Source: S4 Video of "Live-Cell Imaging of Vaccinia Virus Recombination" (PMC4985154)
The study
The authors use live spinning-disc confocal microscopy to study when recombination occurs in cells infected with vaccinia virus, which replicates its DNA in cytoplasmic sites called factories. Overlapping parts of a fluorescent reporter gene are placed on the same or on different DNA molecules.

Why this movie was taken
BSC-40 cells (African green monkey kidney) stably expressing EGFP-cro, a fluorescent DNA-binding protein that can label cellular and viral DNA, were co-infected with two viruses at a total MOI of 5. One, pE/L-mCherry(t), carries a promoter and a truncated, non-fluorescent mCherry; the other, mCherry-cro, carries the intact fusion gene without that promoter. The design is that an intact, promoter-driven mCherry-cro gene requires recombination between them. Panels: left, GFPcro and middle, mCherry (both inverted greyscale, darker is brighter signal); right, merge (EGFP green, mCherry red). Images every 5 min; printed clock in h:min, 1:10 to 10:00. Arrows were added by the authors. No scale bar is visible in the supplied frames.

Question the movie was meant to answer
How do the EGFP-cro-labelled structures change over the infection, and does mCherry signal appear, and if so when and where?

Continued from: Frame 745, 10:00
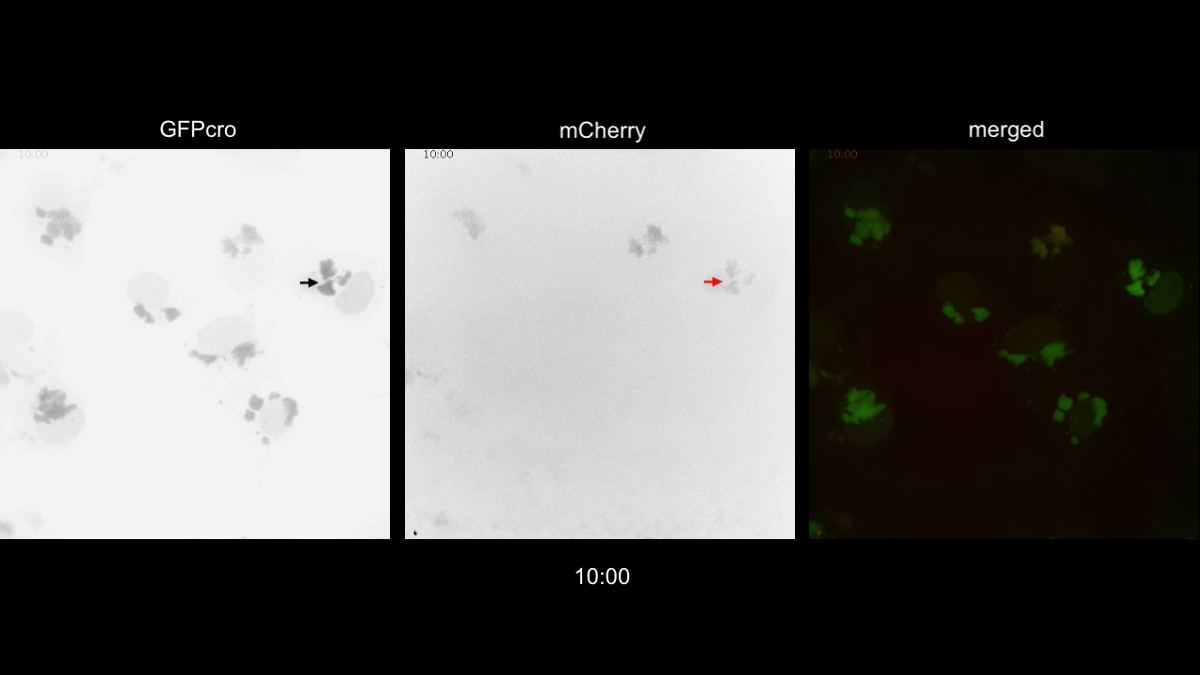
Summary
Vaccinia copies its DNA in the cytoplasm, so EGFP-cro moves from reporting only host chromatin to also reporting viral factories. At 1:10 it marked nuclei alone. Faint specks appeared from about 1:40 and became growing, compact factories by 2:05-2:15, while nuclei in the earliest cells dimmed. Onset was staggered: the brightest cell showed its first speck at 2:10, most visible cells had factories by 2:40, and the dim central cell started around 3:05. Several factories per cell fit several infecting particles. Factories then enlarged, moved and collided. Some contacts looked like fusion (brightest cell, 3:40; upper-left central cell, 3:15 to 4:10), but many pairs stayed distinct or separated. From about 5:15 many factories became paler, larger and irregular, probably as the infection entered its assembly stage, with bleaching also possible. mCherry-cro emerged very faintly at 6:05-6:20 on pale factories in the uppermost left cell and at the lower-left edge, then in the low-reporter cell (6:30-6:45), the left and lower edges (by 7:00), the brightest cell (7:35-7:55), the lower-left cell (weakly, by 8:00) and the dim central cell (8:00-8:20). Three cells stayed negative to 10:00.

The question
The movie clearly shows how the DNA structures change: nuclei only (1:10), small factories (2:40), large compact ones (3:50), then loose, irregular masses (6:20-10:00). mCherry also appears, late, over EGFP-cro-labelled viral DNA in many but not all cells. The delay from first factories to first signal is about four and a half hours in the uppermost left cell, five in the dim cell and five and a half in the brightest, close to the roughly 5.1 h reported for such crosses [PMC9415595]. The companion movies of each parental virus alone show no mCherry on factories to 10:00, so read-through of the promoterless gene or the truncated gene is an unlikely source. A virus already carrying the intact gene labels factories within about an hour of their appearance, so much of the delay here precedes strong expression of a repaired gene. When and where recombination occurred is still answered only in part: expression takes time, the protein can bind DNA other than the genome encoding it, and fusion cannot be firmly separated from overlap.

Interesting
First, mCherry marked the pale mass in the uppermost left group but never the dense bodies beside it. Two nuclei overlap there from about 4:10, and the mCherry haze grew over only one. The dense bodies are thus probably a neighbour's younger factories, and the sharp limit is a cell boundary. The second nucleus is clear, the assignment of factories inferred. A membrane marker imaged in three dimensions would test it.

Second, several factories in one cell lit up together before any visible merger, as in the uppermost left cell at 6:20-6:45 and the lower-edge pair, and coalescence elsewhere gave no signal. Product probably spreads and binds every factory in its cell, so mCherry shows which cell recombined more reliably than which factory. This is well supported for spread to the nucleus, less so between factories. In situ hybridization for each parental genome, with photobleaching recovery of mCherry-cro, could separate the two.

Third, the dim central cell replicated late yet gave the strongest final signal, and other low-reporter cells were also positive, while three cells with stronger EGFP-cro were not. EGFP-cro may compete for DNA sites, but the brightest cell is positive too, so a favourable mix of parental viruses is as likely. This is a guess from few cells. Scoring mCherry against EGFP-cro level in many cells, and in cells lacking EGFP-cro, would test it.

